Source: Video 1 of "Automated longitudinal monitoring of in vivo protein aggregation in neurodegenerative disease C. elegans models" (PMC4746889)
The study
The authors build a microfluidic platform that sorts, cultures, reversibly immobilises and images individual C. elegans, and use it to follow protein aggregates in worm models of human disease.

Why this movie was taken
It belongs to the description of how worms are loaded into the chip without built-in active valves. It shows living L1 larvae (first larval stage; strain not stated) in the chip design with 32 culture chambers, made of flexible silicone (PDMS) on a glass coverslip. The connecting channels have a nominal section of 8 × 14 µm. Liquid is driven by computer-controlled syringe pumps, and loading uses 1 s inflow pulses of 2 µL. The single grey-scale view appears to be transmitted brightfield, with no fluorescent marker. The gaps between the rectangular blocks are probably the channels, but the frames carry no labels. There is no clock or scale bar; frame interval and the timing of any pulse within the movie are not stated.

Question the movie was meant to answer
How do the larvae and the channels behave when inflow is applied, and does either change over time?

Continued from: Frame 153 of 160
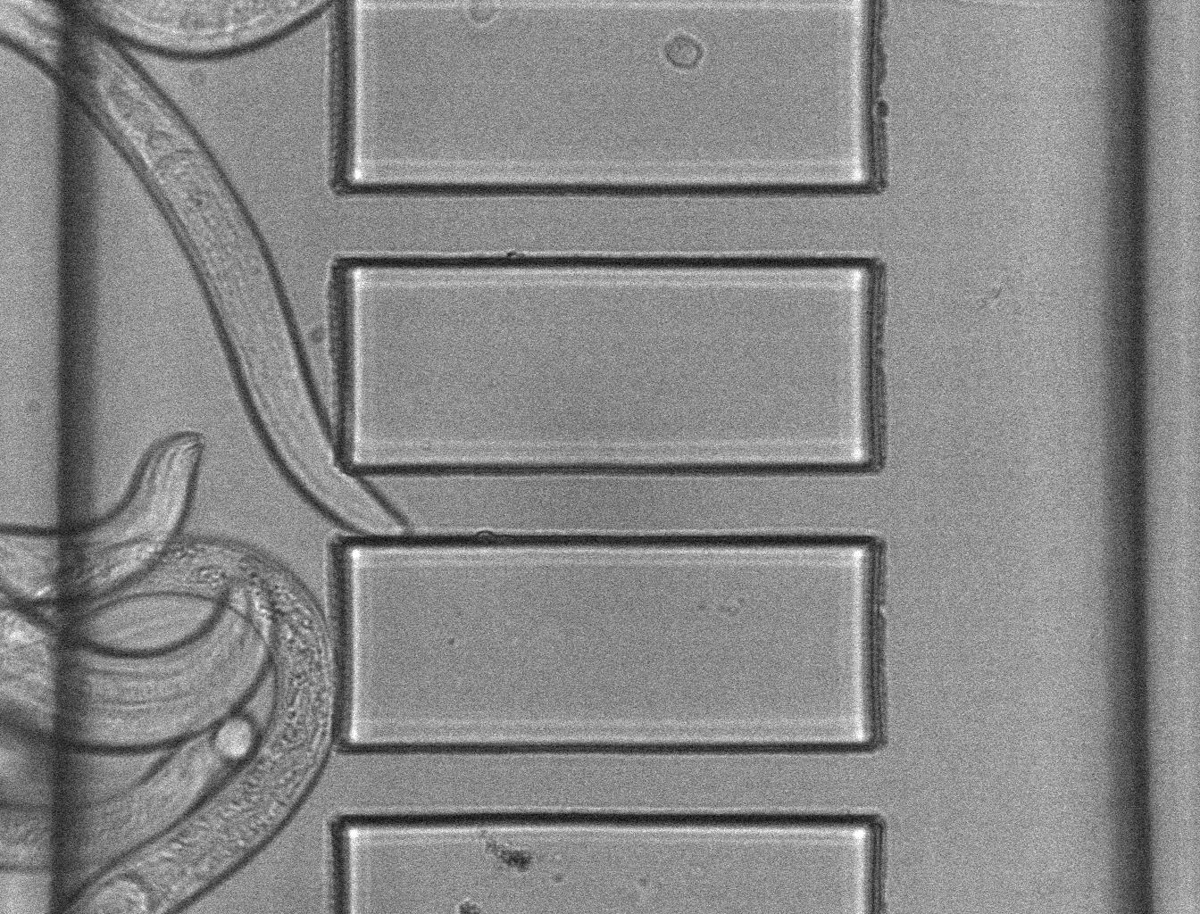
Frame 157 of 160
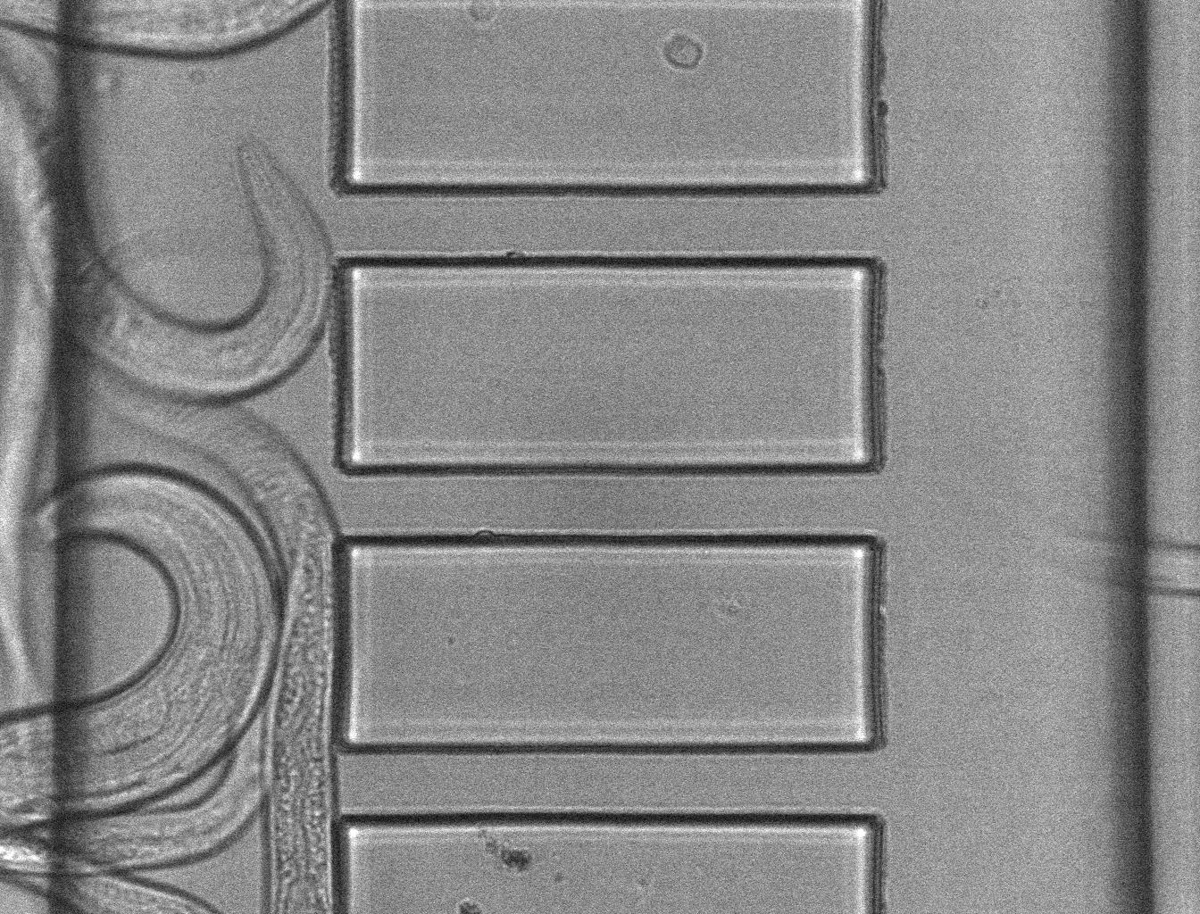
A narrower larva has entered the middle gate deeply, head first, and has probably crossed it. Its leading tip went from about a tenth to roughly two-fifths, half and then two-thirds of the channel, swinging from the upper wall to the lower as it advanced. Those alternating bends suggest active body-wall muscle pushing against the walls, though flow may have helped. The pharyngeal bulb, with a dark line marking the start of the gut behind it, follows the tip toward the mouth, so the head led.

One frame later the channel is empty and a blurred body lies beyond its exit. This may be the same animal leaving, but the crossing was missed, and withdrawal with another larva appearing cannot be excluded. A surge of flow could explain so fast a last step, and several bodies on the crowded side are blurred in the same frame. Slow head-first entry followed by a sudden exit also matches the earlier crossings of the lowest gate.

The trunk stayed bent around the block corner throughout, so my view that it must straighten was wrong. Slenderness probably matters more, and the gate, though not widening now, is still about 14% wider than at the start. Meanwhile the granular larva straightened along the lower blocks, covering the lowest mouth.

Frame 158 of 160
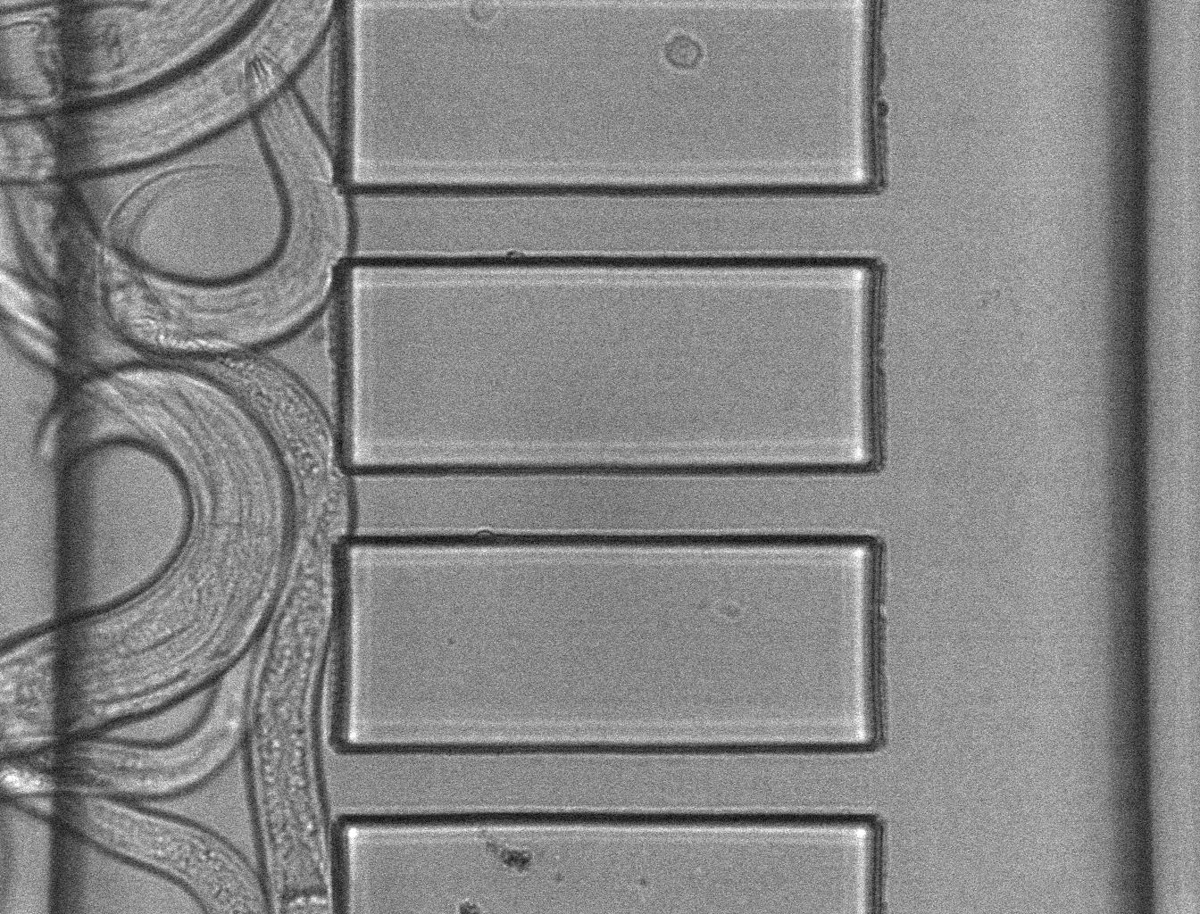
The larvae have closed the upper two gates broadside again, within one frame, probably because neighbours crowded in behind them. Thick bodies arrived beside the upper gate, and the broad curved larva shifted its bend toward the middle one, where it now presses the granular larva into the mouth. Two flanks bowing together could also mean an inflow pulse, but the granular trunk eased off the block beside the lowest gate, so the push was not uniform.

The animal at the upper gate advanced along the block, its ridged tip, probably the head, passing the mouth without turning in. Its flank followed and now fills the entrance, so forward crawling itself can block a gate.

The blurred body has left the far space, which fits a freed larva moving on but cannot confirm the missed crossing. The gates, already wide, grow no wider under this load: the soft bodies deform, while their pressing does not measurably spread the PDMS.

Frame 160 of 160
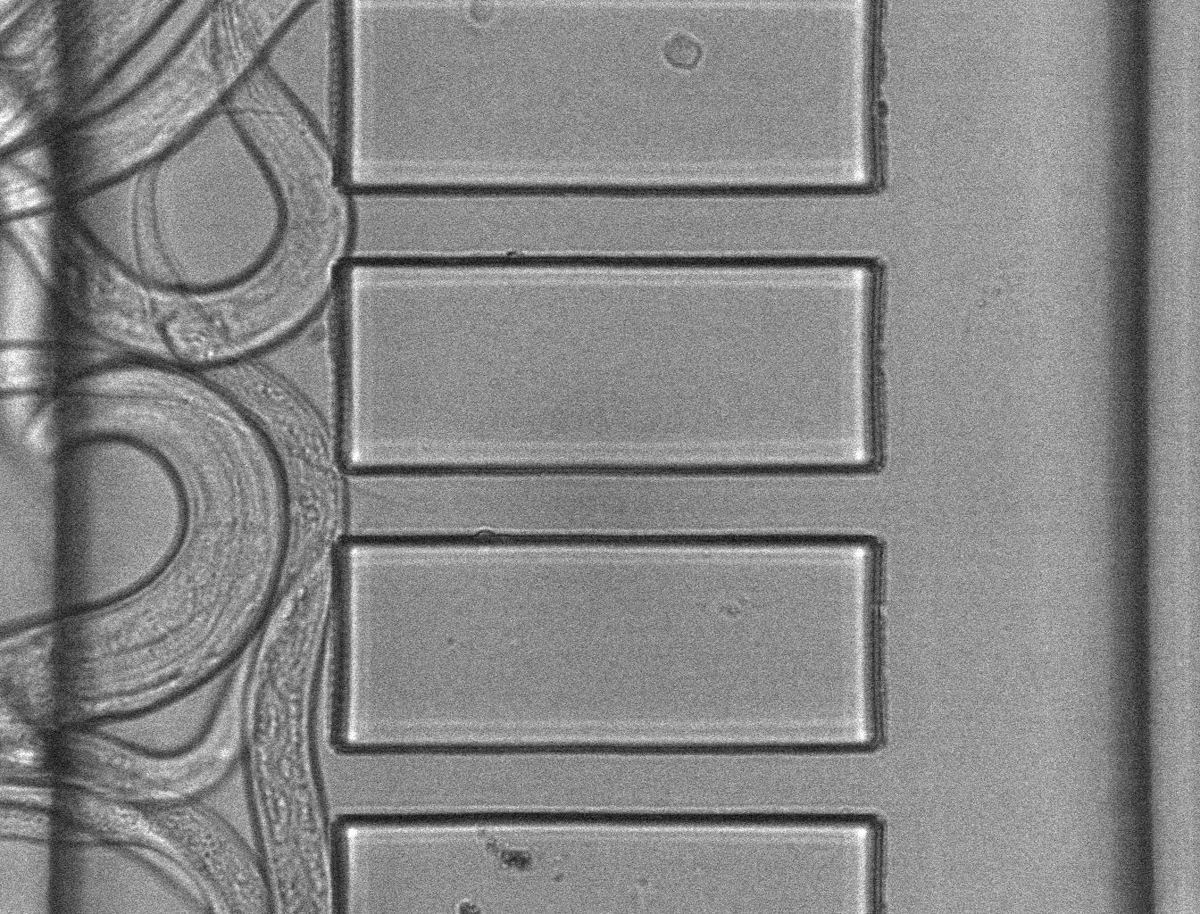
The larvae end the movie still plugging the upper two gates broadside, but the plug leaks at its slender ends. A fine tail slipped past the two stacked flanks to about a fifth of the middle channel, then partly withdrew one frame later. The granular flank eased back slightly from that mouth, while the flank in the upper gate stayed bowed in. This mixture suggests local muscle activity and shifting neighbours on top of any steady push.

The animal at the upper gate briefly rounded its bend, then reopened it, its ridged tip staying turned away from the channel. A narrow neighbour uncurled until its blunt end overlapped that flank, again showing depth for thin parts to slide past.

Across the movie, the larvae made many reversible probes, two clear full crossings of the lowest gate and three probable crossings whose key step fell between frames. The gates end about 13% wider than they began and are slowly narrowing. Unmarked pulses leave the cause of that change open; body width, orientation and behaviour, together with brief surges, seem to govern passage.

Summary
The larvae are soft, pressurised tubes bent by body-wall muscle, and the PDMS gates favour slender bodies entering by an end. Two larvae clearly crossed the lowest gate head first: one advanced steadily and swept out as a blur at frame 19, and one stalled near halfway, reached the exit at frame 63 and was beyond it at frame 64. Three more probably crossed: the lowest gate at frames 113–115, the upper gate tail first at frames 131–132, and the middle gate at frames 156–157. Between these, heads and tails mostly probed and withdrew. Near frame 115 the larvae packed together, and at most of frames 142–160 they lay broadside, bowing flanks into the gates.

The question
Both the larvae and the channels change. All three gates rise and fall in width together, whether or not a body is inside. They widen by about 7% up to frame 26, partly narrow, widen again near frames 50 and 65, return to the starting width at frames 85–103, jump by about 6% within three frames (103–106), rise briefly again near frame 116, ease, and then widen from about frame 130 to about 15% above the start near frame 147. They are still about 13% wider at the end.

Larvae tend to crowd the gates when these are wide, and four of the five clear or probable crossings fall during a widening. The last steps are sudden and blurred, unlike the slower approach. Pressure pulses that push larvae and swell the elastic PDMS would explain all this; PDMS channels are known to enlarge under flow pressure (PMC10673418). Larvae that fill a channel take the whole pressure drop, so neighbours crawling in different directions do not exclude flow. The block ends draw back more than the long sides, and before frame 130 debris contrast barely changes, both of which favour deformation over focus. After about frame 134 debris contrast also rises, so a focus change may add to the late widening. With no pulse marker or clock, the link to inflow remains an inference.

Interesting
First, some larvae are far wider than others: at frame 151 the wide animal clearly exceeds the gate. This could mean mixed age, or flattening under the ceiling. The difference is clear, its cause is not. Staging animals and measuring width and depth before and after loading would separate these.

Second, heads often stopped about a third of the way in and withdrew (frames 70–92, and a shorter entry near frame 139), yet one stalled head crossed when the gates widened at frames 62–64. Wedging, touch-evoked reversal or both could limit entry, and a pressure rise could overcome them. I am moderately sure that reversal is active; nose touch is known to trigger it through the ASH neurons (PMC2729924). Comparing *mec-4* mutants (gentle body touch, PMC7010410), animals lacking ASH, and paralysed larvae, with pressure recorded alongside gate width, would test it.

Third, one larva kept a sharp inner crease that travelled with its pharyngeal bulb (frames 147–151). It may be reversible cuticle buckling, or a defect or injury from confinement; I am unsure. Following that animal after release, with labelled cuticle collagen and muscle, would show whether it recovers.

